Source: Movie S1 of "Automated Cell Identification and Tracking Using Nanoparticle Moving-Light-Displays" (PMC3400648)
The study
The authors load live A549 human lung cancer epithelial cells with fluorescent quantum dots (Qtracker 705, 4 nM, 1 h), which are taken up into intracellular vesicles. Time-lapse confocal imaging starts 24 h later, and the vesicles are used as point-like light sources to identify and follow cells by computer.

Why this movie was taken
It shows one small region in three matched views, so the reduced point display can be compared with the images it came from. Left: bright field. Middle: quantum dot fluorescence (white), a composite of the sharpest regions from 8 focal planes. Right: computed point map; blue dots are the detected centres of labelled vesicles, red dots are the centroids of the clusters to which the software assigned them. Images were acquired every 5 min with a ×40 air lens; no clock or scale bar is visible in the frames supplied, and it is not stated whether every time point is shown.

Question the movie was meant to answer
What happens to the cell over the sequence, and how do the labelled vesicles, points and centroids change alongside it?

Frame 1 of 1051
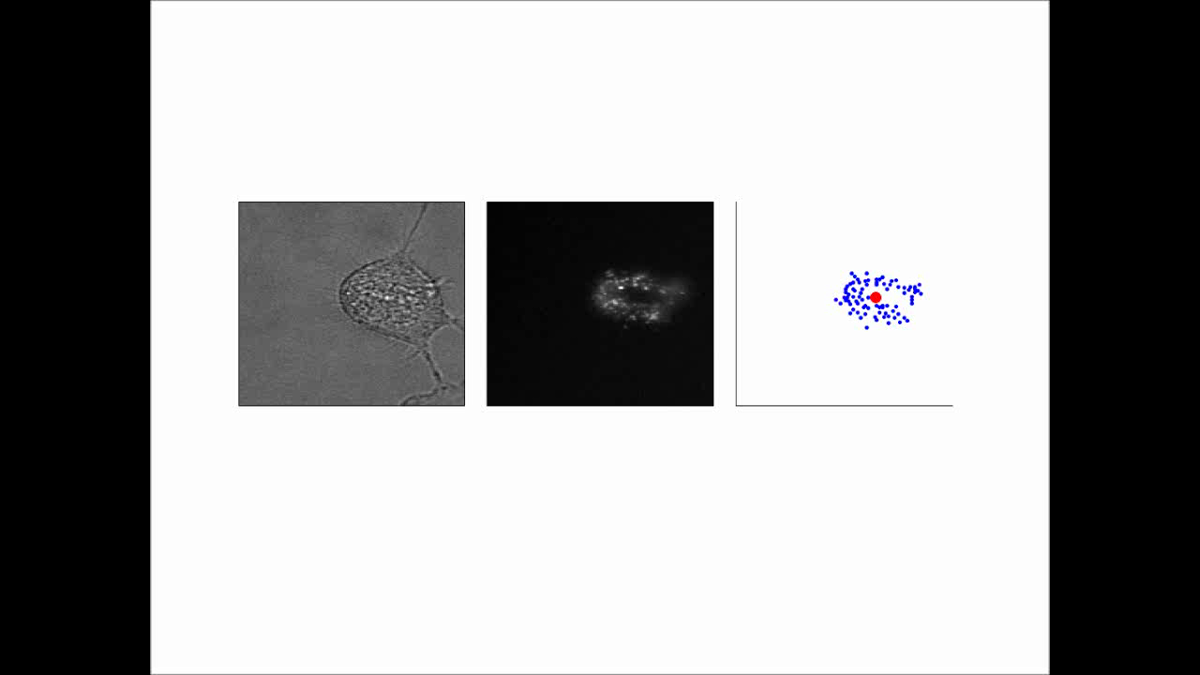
This A549 lung epithelial cell carries quantum dots that it took up a day or more earlier and now holds in intracellular vesicles. From other work in A549 cells, quantum dots taken up with a growth-factor receptor travel along microtubules from early endosomes to lysosomes around the nucleus [PMC3447934]; these unliganded dots probably follow a similar route. The cell cannot make more dots, so the label can only be moved, merged, lost or, if the cell divides, shared between daughters. The experiment asks whether vesicle positions alone can report where a cell is and what it is doing.

At the start, the cell is attached and in one piece, but it is probably already rounding for mitosis. The authors' wide-field companion movie shows the same cell contracting over the preceding 10–15 min from a longer, flatter shape. Its granular body is compact, about 16 by 25 µm, with long thin processes drawn from its corners and fine spikes fringing its curved margin. After such a retraction these are most likely retraction fibres, the tethers by which mitotic cells stay loosely attached [PMC7423972]; no actin or adhesion marker confirms it. The labelled vesicles form a ring around a dark oval. An intact nucleus would exclude them this way, but so would condensing chromosomes and a forming spindle, and no DNA marker separates these. The ring lies well inside the cell outline and the processes carry little label, so the points mark the vesicle-rich cytoplasm rather than the cell edge. The software assigns all of them to one cluster, with a single centroid near the cell's middle, as expected for one cell.

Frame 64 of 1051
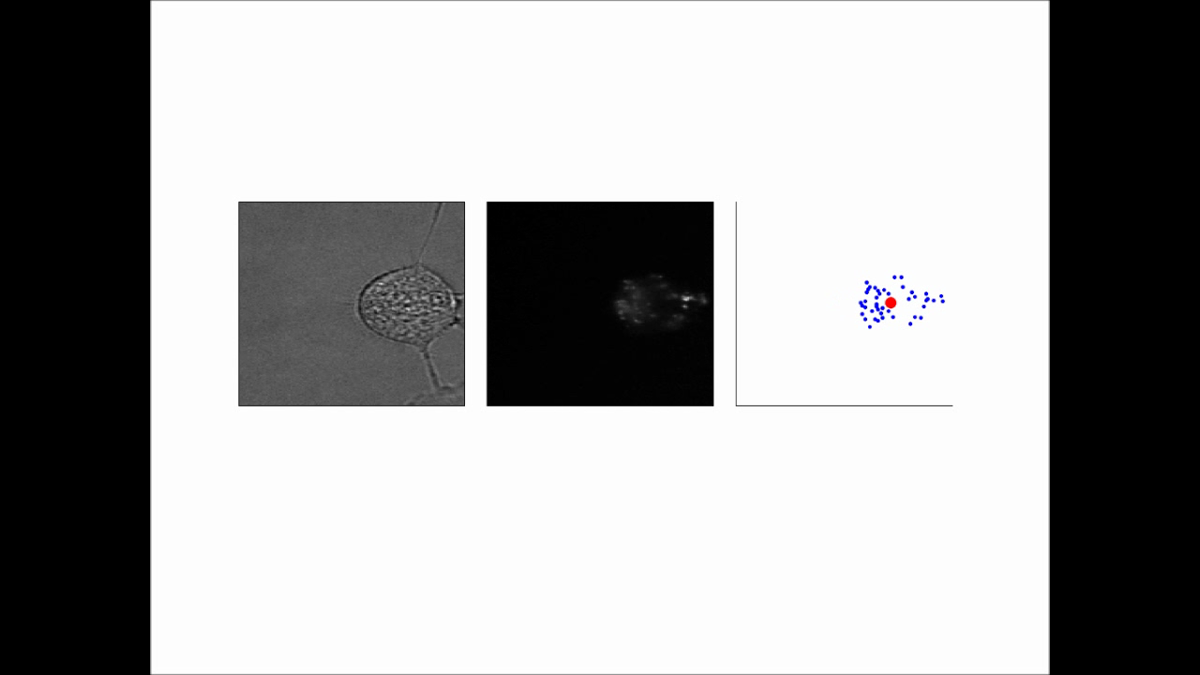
Over about 10 min the cell pulls in the last of its spread margins and rounds up further, while its body shifts toward the side where several processes attach. The drawn-out corners have become a smooth, nearly oval outline, and the processes above and below now leave the body abruptly as thin strands. Probably actomyosin tension in the cortex is rising as adhesions let go, leaving the strands as remaining anchors. Continued rounding at this speed fits early mitosis, in which adherent cells take apart focal adhesions and stiffen the cortex [PMC7423972]. A retracting or stressed cell could look similar, and nothing here shows chromosomes.

The vesicles travel with the body, and the single centroid follows. The ring has loosened and its central gap is less distinct, while a few bright vesicles collect near the attached side. Roughly half the points have disappeared and the label is dimmer by a similar proportion. The cell is unlikely to have shed that much cargo in 10 min; vesicles crowding together or lying out of focus in a taller cell, or fading label, would lower the count.

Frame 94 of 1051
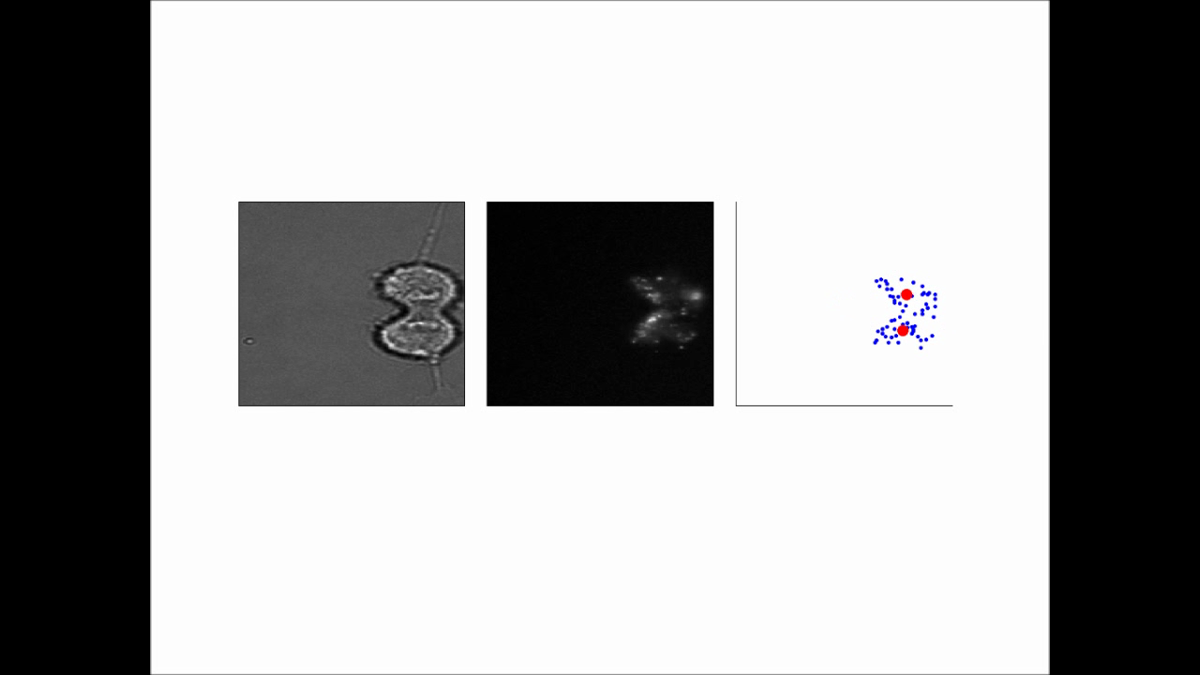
Within a single 5 min interval the cell has entered cytokinesis: a furrow has pinched the oval body into two lobes of similar size, still joined by a broad neck. This confirms that the earlier retraction was mitotic rounding. A ring of actin and myosin II probably drives the constriction, positioned by the anaphase spindle. The lobes separate along the cell's long axis, on the line between the two remaining anchored processes. In HeLa cells, retraction during rounding and the retraction fibres it leaves guide the spindle axis [PMC4910015], so that may be true here, although inherited cell shape could do the same. The chromosomes should already have separated, but none are identifiable.

The labelled vesicles have been shared about equally between both lobes. They lie mostly along the sides and near the furrow, leaving sparser central regions that chromosomes or spindle may occupy. The point count and brightness have risen again, so the earlier drop was not lasting loss of cargo; crowding or focus explains it better. The software now assigns two centroids, one per lobe and about 9 µm apart, before the daughters have visibly separated.

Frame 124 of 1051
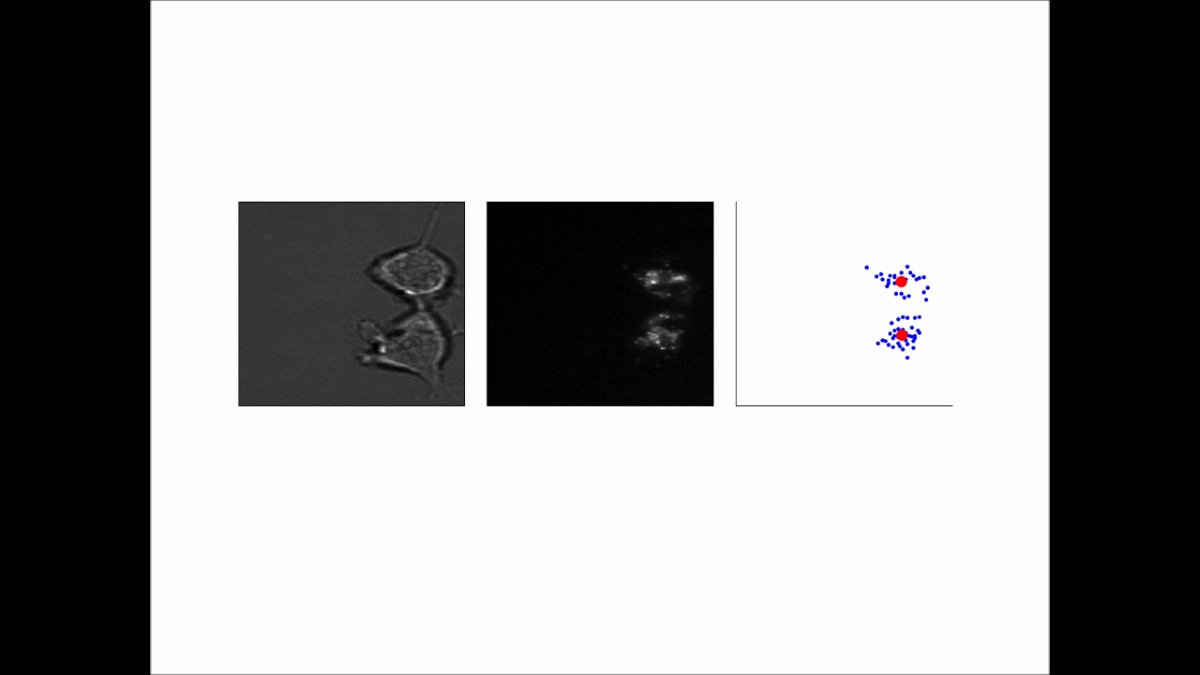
The furrow has closed down to a thin bridge, and the two daughters are leaving mitosis and starting to re-spread. The contractile ring has probably compacted the spindle midzone into a midbody, but the daughters remain joined, so abscission has not yet happened. The daughter below the bridge is ahead: it has pushed lobed protrusions toward the open substrate and broadened into the anchored process beneath it. Rac-driven actin assembly and new adhesions probably power this, although some lobes could be blebs. Its sister is still compact, with one pointed corner and its old process intact, so the two are out of step.

The vesicles now form two groups with a clear gap at the bridge, and the centroids have moved apart with the daughters. Both inherited substantial label, with somewhat more points in the spreading daughter. Within each, most vesicles gather away from the bridge and a few lie beside it, perhaps around a reforming nucleus.

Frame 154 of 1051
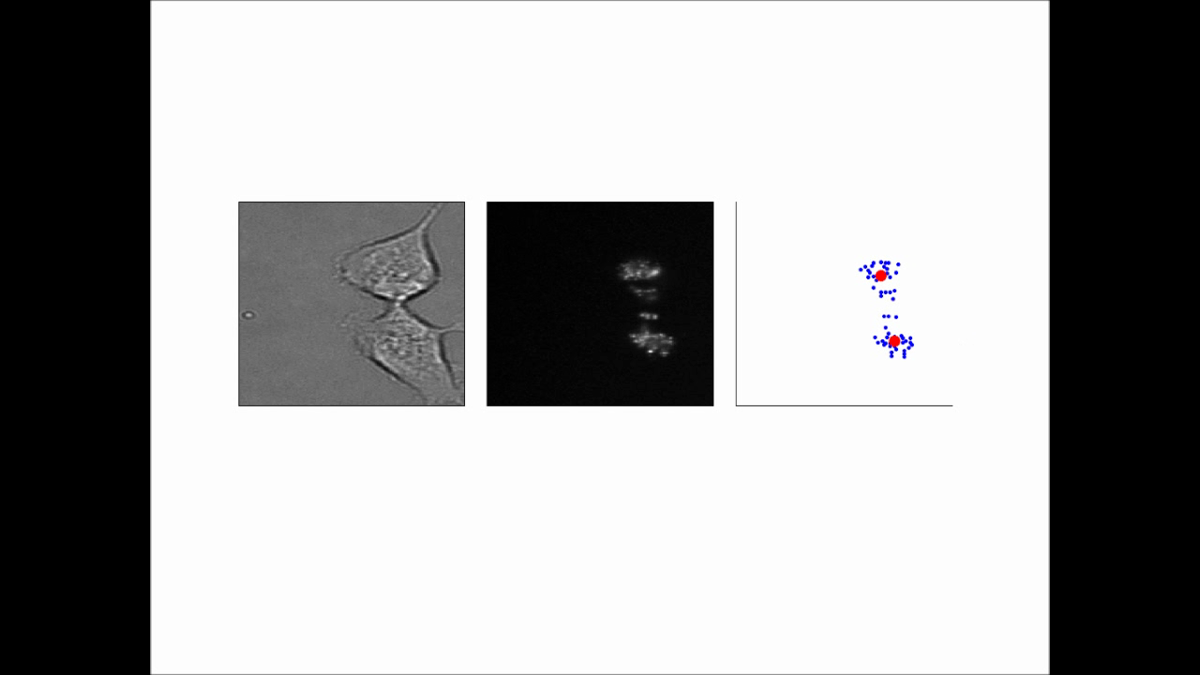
Both daughters are now flattening and re-spreading, and the upper one has largely caught up. It has changed from a compact body into a broad wedge that widens into its old process, with a fine-fringed margin facing open substrate. Its sister's coarse lobes have given way to a thin, ragged edge, which suggests adhesive protrusion is replacing any blebbing, and its side strand now draws out a corner. Probably cortical tension is falling while actin assembly and new adhesions pull the edges outward. The daughters still meet at a short, narrow bridge with a bright spot, perhaps the midbody, so abscission is not evident.

The vesicles form a near mirror image: a large group away from the bridge, a small row beside it, and a gap between that probably holds the reforming nucleus. Dynein may be gathering the larger group around each centrosome, which usually lies on that side after anaphase. Both daughters keep similar point numbers, and their centroids have moved farther apart, tracking separation despite the remaining bridge.

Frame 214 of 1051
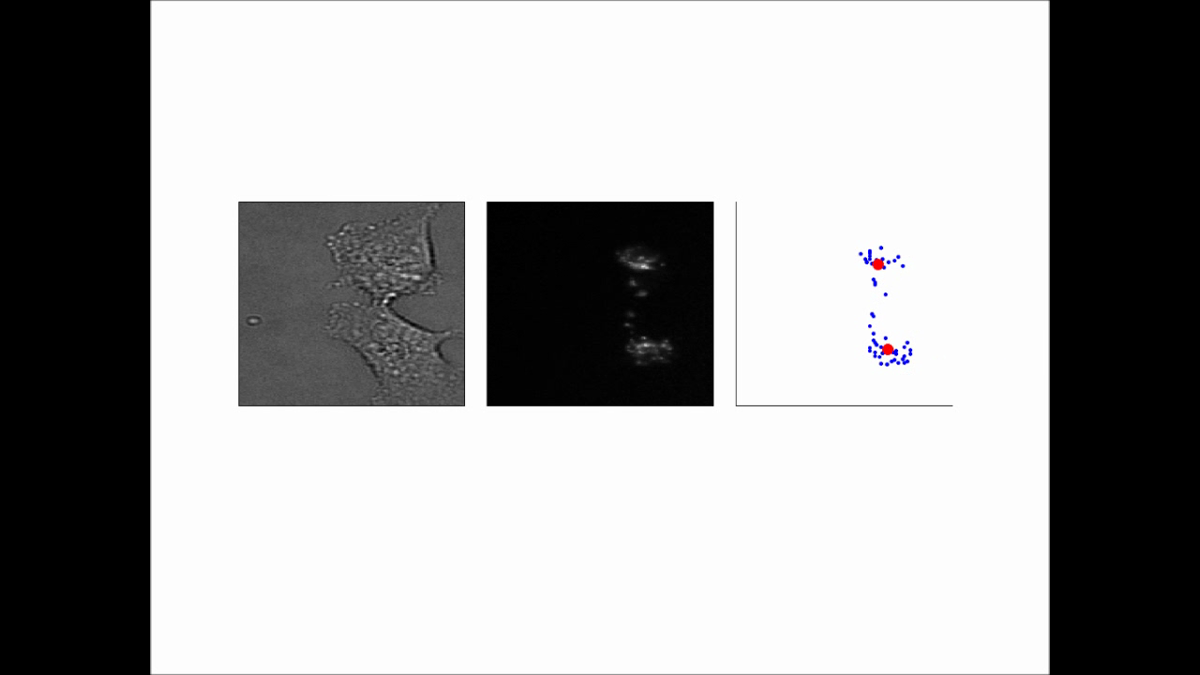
Both daughters have flattened much further while staying tethered. The upper one first pushed thin, ragged protrusions out on both sides above the bridge, then partly withdrew the one facing away from the open substrate, so its edge is still testing for adhesion. Its old process is now absorbed into a broad margin. The lower daughter keeps a flap beside the bridge, while its opposite edges bow inward between attachment points, as expected of contractile cortex strung between adhesions. Steep, dark borders have faded along much of both outlines, consistent with thinner cells. The bright bridge remains, so abscission is still not evident; in other cultured cells it can lag furrowing by an hour or more.

The main vesicle groups have moved farther apart, and the centroids with them. Those nearer the bridge now form a sparse trail along one side, probably skirting each widening nucleus. The upper daughter's points have dropped markedly while its label looks packed into a bright streak, so merged detections are likelier than lost cargo.

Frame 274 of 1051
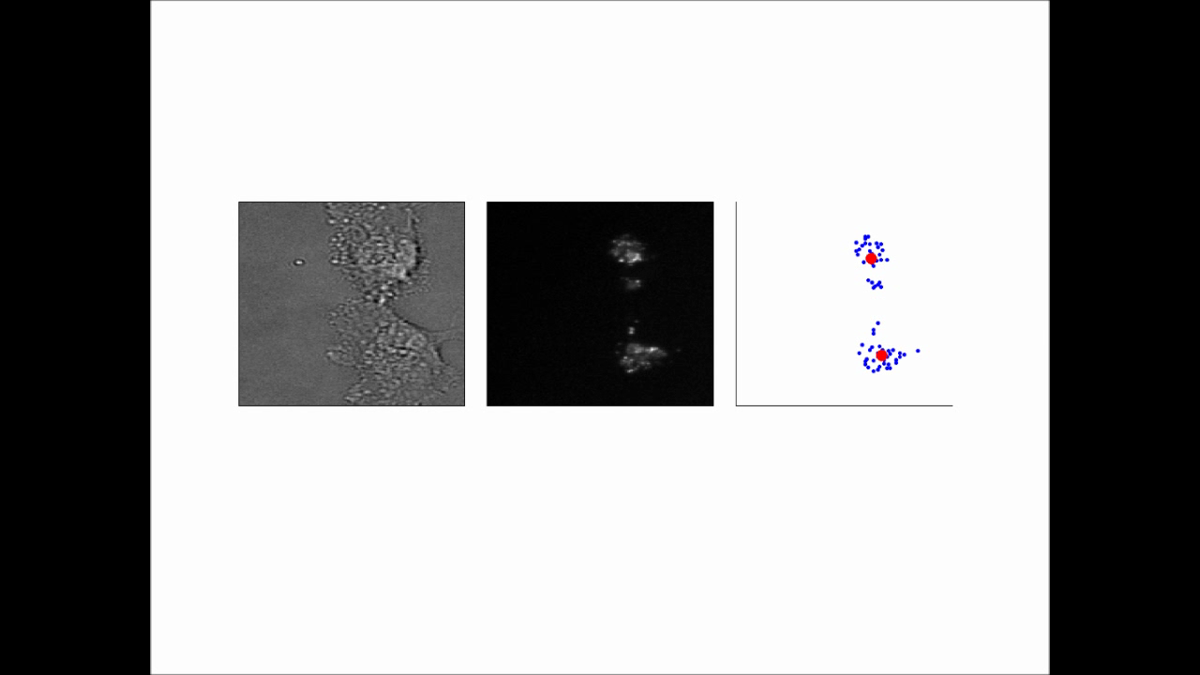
Both daughters are still spreading, now by filling in the margins between their anchors. The lower daughter's inward-bowed edge toward the open substrate has advanced into a ragged, lobed front, so protrusion there has overcome the contractile cortex. The upper daughter has extended away from its sister, and thin, fringed cytoplasm now reaches past its formerly sharp, dark side border. New actin-driven protrusion and adhesion probably hold these edges out. The coarser granularity may be partly a focus change. The narrow, bright-spotted bridge persists, so abscission is still not evident.

The upper daughter's packed streak of vesicles has opened into a rounder group and its point count has recovered, which supports merged detections over lost cargo. The side trails have broken up: a small cluster remains near the bridge in the upper daughter and only a few points in the lower, perhaps because dynein drew the rest into the main group. One point now lies far out in the lower daughter, possibly a vesicle carried outward. The centroids have separated only slightly more, so the daughters are spreading more than migrating apart.

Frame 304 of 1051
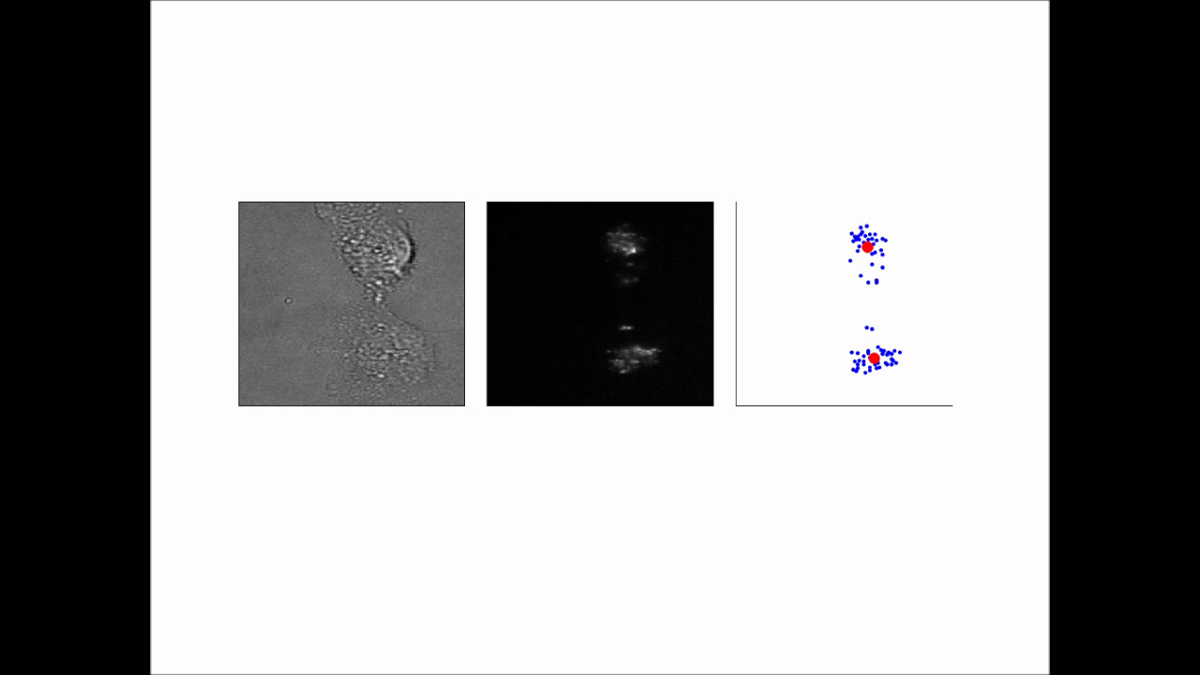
The daughters' behaviours have diverged: the upper one has drawn in its flanks and shifted away from its sister, while the lower one has stayed flat and broad. The upper daughter now tapers to the bridge, and a rounded, steep border has replaced its fringed side, so the adhesions I credited there were short-lived. Its far end has pushed a lobe toward open substrate, which suggests it is polarizing, with protrusion ahead and actomyosin contraction behind. The lower daughter's side strand has nearly vanished and its notched edge has filled out; its fainter texture fits thinner cytoplasm, though focus may contribute. The narrow bridge remains, so it probably now bears tension, and abscission is still not evident.

The centroids have separated more than over the previous interval, mostly through the upper daughter's shift. Its bridge-side vesicles have loosened into a trail, while the lower group has flattened into a crosswise band, perhaps along one side of the nucleus. The lower daughter's outlying point is gone, so that vesicle may have returned or become undetectable.

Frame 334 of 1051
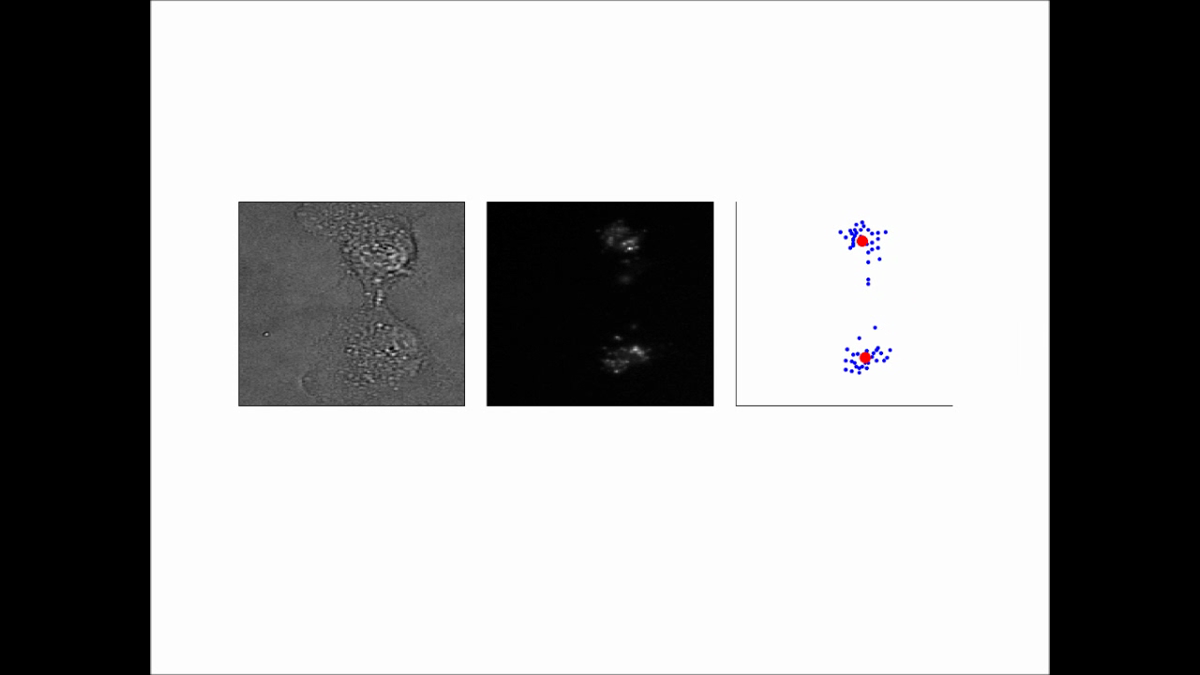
Both daughters are now extending toward the same open side while still tethered. The upper one's far-end lobe has grown into a broad, rounded front, which supports the polarization I suggested; its steep opposite border has softened, so that flank has probably flattened rather than kept contracting. The lower daughter now shows a smooth, thin lobe on that side, largely free of granules, as expected of an actin-driven lamellipodium that excludes organelles. The bridge has become a longer, thinner strand with several bright spots, consistent with stretching between diverging bodies, and abscission is still not evident.

In the upper daughter, a rimmed oval, probably the nucleus, lies between the main vesicles and the few beside the bridge, supporting the earlier reading of that gap. Both centroids have shifted toward the new fronts but separated only slightly, and no detected vesicles have entered either lobe. The lower daughter's crosswise band has loosened, with fewer points detected, more likely from crowding or focus than lost cargo.

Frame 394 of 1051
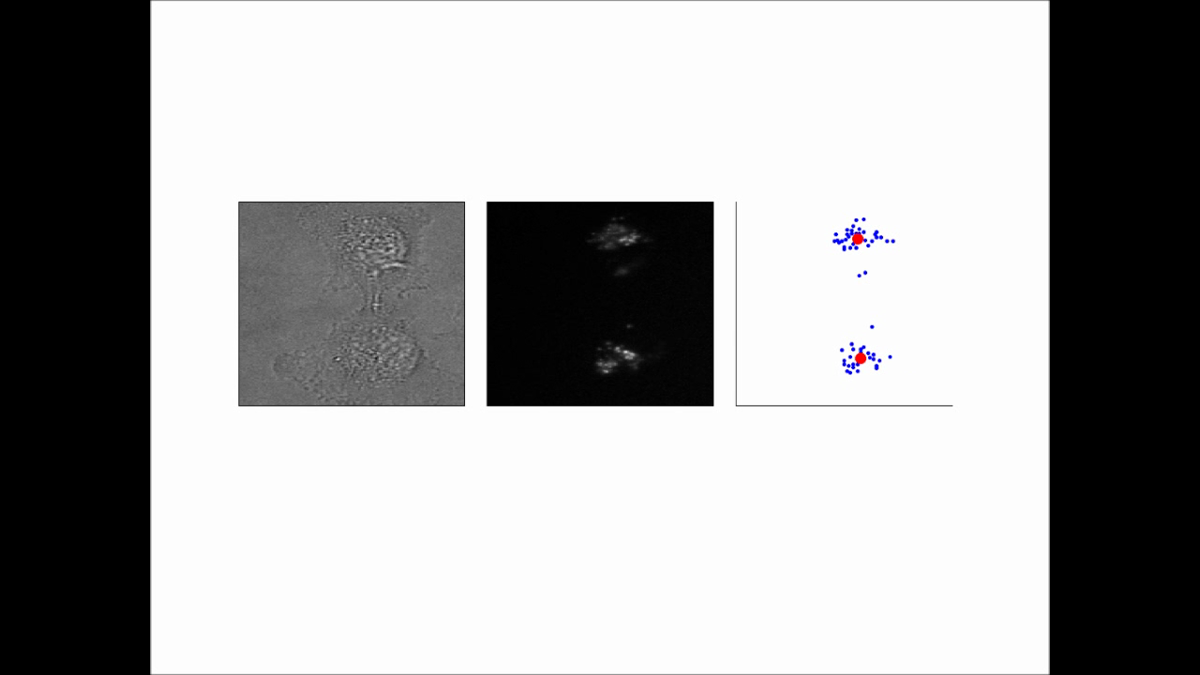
Both daughters are spreading through thin sheets rather than moving apart, and they remain tethered. The upper one has surrounded its thick, granular body with ragged, nearly granule-free cytoplasm on both flanks and beside the bridge. Probably branched actin is pushing these lamellae out while the nucleus and organelles stay behind; a sharp arc beside the bridge may mark the step between the two. Renewed spreading toward the bridge weakens my earlier reading of a lasting front and contractile rear. The lower daughter's lobe first lost definition, then re-extended as a longer, narrower tongue, now with granules inside. The bridge is a thin strand with a bright crossbar, possibly the midbody, so abscission is still not evident.

The upper daughter's vesicles have tightened into a crosswise band, leaving just two points near the bridge, while the lower group has become more compact. Both centroids edged toward the open side with almost unchanged separation, so the points track the organelle-rich bodies and miss most of this edge growth.

